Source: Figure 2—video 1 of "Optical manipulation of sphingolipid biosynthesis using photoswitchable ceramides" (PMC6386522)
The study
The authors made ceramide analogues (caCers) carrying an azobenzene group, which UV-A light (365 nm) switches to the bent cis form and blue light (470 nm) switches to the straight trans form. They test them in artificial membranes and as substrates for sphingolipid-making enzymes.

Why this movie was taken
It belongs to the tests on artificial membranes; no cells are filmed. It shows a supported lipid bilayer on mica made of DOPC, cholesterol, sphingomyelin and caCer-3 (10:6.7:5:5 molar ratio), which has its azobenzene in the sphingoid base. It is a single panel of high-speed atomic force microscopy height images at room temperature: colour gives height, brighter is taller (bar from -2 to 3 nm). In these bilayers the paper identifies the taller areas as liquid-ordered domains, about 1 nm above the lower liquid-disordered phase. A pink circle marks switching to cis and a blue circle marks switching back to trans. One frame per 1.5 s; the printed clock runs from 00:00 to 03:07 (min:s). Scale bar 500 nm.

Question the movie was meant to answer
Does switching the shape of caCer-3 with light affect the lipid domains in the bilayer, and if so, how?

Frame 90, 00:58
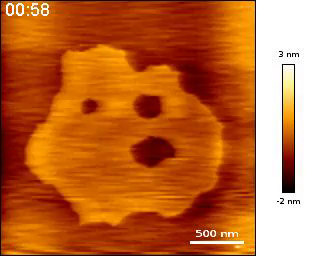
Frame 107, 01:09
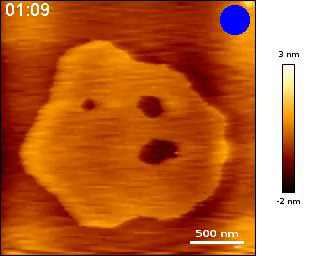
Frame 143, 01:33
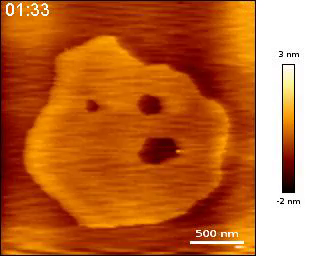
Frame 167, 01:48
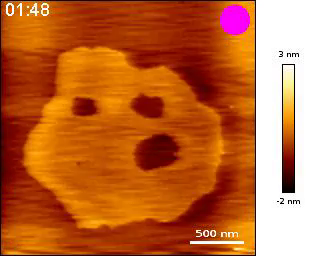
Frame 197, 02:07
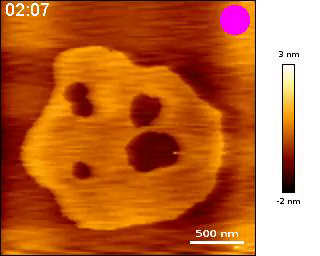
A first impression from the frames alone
Biphasic UV-A response: the rim retreats, then re-advances while interior pools keep growing. Seen: in both UV-A exposures the outer edge first pulls back, then creeps outward while enclosed pools go on enlarging (about 00:40-00:46, and much more clearly 01:48-02:07). From 01:48 to 02:07 Lo area falls by only 1-2% although the pools grow a lot. Simple Lo-to-Ld conversion should keep the rim retreating or stop it. Inference: after a fast conversion step, a slower process may redistribute area. Bent cis-caCer-3 taking more room, growing trapped Ld pushing fluid Lo outward, or transfer of Ld from rim to interior would each do this. The outline could therefore act as a mechanical readout of photo-expansion as well as of phase balance.

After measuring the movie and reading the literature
Fluid holes keep growing while UV stays on
In one ordered membrane patch, in both ultraviolet exposures, the fluid holes went on growing and the outer edge moved out by nearly the same area after the patch had stopped losing ordered area, and the holes began to shrink as soon as the light went off; why is untested.

The movie follows one ordered (Lo) island with fluid (Ld) pools inside. What cannot be tested comes first: there is no caCer-free bilayer, pool-free domain, isomer measurement or dose series in these files, so the cause stays open.

The reader's observation is right, in 2 of 2 UV exposures of this one domain. In the second, the outline fell from 28332 to 26348 px and then recovered to 27723 px under unbroken UV, while pools rose from 2525 to 4054 px and Lo changed by 0.6%. Noise is about 30 px. The first exposure is a smaller version. Both scan axes expand, and three segmentation settings agree.

Lo loss is over quickly, with a time constant near 3 s. After that, fluid area appears inside and the rim moves out by nearly the same amount. The paper plots total Lo area with its plateau (Fig 2c), and a total hides this exchange.

In 2 of 2 exposures the pools turn from growth to shrinkage within about one image of UV-off; the outline follows slightly later. All seven pool-exposures grew late in UV, and all six measured shrank in the dark. The reversal is not a mirror image, however: over the whole dark interval the outline falls little and Lo takes up most of the lost pool area.

The caCer-4 movie repeats this only in part. Pools grow in UV and mostly shrink in the dark, but some level off before UV-off, and after the second UV 4 of 6 shrank, one was flat and one grew. After the first seconds of blue light, 7 of 11 pool-exposures grew and none shrank; in the caCer-3 movie blue gave a mixed result. Blue makes trans lipid, so growth there does not fit a simple tail of cis conversion.

My preferred inference, at about 35%, is that steady photoswitching drives a lipid flux from Lo into pools and back onto the rim, opposing line tension. A slow tail of conversion with photo-expansion, and heating or cantilever disturbance, are close rivals. Mechanical pushing is not established: the rim map fits in one of four intervals, and a small pool moved against the prediction.

The nearest outside paper opened, on photo-Gb3, already reports lakes vanishing after UV. What I did not find in print is the area budget under continued UV and its turnover at UV-off. Frank 2016 could not be read. A caCer-free bilayer under both lights, and pulsed light at equal cis fraction, would decide.

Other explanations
(a) Slow remainder of cis conversion with photo-expansion, stopping with the light (30%). For: pool growth slows during UV; Lo rises about 1% in the dark; azo-PC membranes expand under UV (PMC10625111). Against: Lo loss has tau about 3 s; constant Lo in both exposures needs a balance; growth under blue in video 2 is not predicted.
(b) Growing pools mechanically pushing Lo outward: a transport route that can combine with any driver (25% that it is the main route). For: UV2 rim displacement by angle follows a flow solution with pools as sources (Spearman 0.73). Against: curvature also fits (-0.63); a diffusive rim deposit predicts the same map; UV1, dark 1, dark 2 give 0.18, 0.02, 0.01, so 1 of 4 intervals; the lower-left pool moved about +2 px in x where flow predicts -3.2.
(c) Heating or cantilever disturbance by the light (25%). For: would act under either colour and stop at once; scan glitches occur at switching. Against: heating should shrink Lo, yet Lo stays level in UV and is larger in blue; membranes without the photolipid were unchanged by UV and blue in another system (PMC12414666). No control here.
(d) Drift, axis scaling or segmentation (<5%): UV2 rise of 1375 px against 30 px noise, both axes, three settings.

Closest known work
Nearest opened: PMC6386522 (the source): same movies, Lo area with its plateau; no outline/pool split. Nearest by others, opened: PMC12414666: UV makes Ld lakes in Lo membranes with photo-Gb3 and many vanish afterwards as they equilibrate with outer Ld; this covers dark loss of lakes. Left as new: the area budget under continued UV (pools and rim together at nearly constant Lo) and its turnover at UV-off, in one domain.
PMC7115998 (opened): photolipid domains grow by merger and by diffusive recruitment; switching to trans shrinks Ld domains; no steady-light test in passages read.
PMC10625111 (opened): azo-PC area expansion, relevant to rival (a).
PMC8217494 (opened): fuelled droplets grow and lack ripening; related in idea only, and its passive droplets lacked ripening too.
PMC11782902 (opened): no match for AFM or lipid domains.
PMC13643503 (abstract only): reverse Ostwald ripening model for condensates.
Frank et al. 2016 (ACe ceramides), cited by the source, was not found and not read: the main gap.

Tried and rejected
First segmentation failed late where a pool nears the left rim; corrected, but frames after about 265 remain unreliable in two of three settings. Pre-UV noise in a check wrongly included UV frames; replaced in a check. Pool height contrast rises with UV (1.23 to 1.43 nm) but also with pool size; not used. Summed video 2 pools were contaminated by rim notches; single pools were tracked. My earlier statement that video 2 turns exactly at UV-off was wrong: the fitted breaks come 3 s or more earlier. My earlier picture of an equal dark exchange was too strong: end to end Lo takes up most of the pool loss. One small video 2 pool was listed under two names (small147, C2) in a check and is counted once.

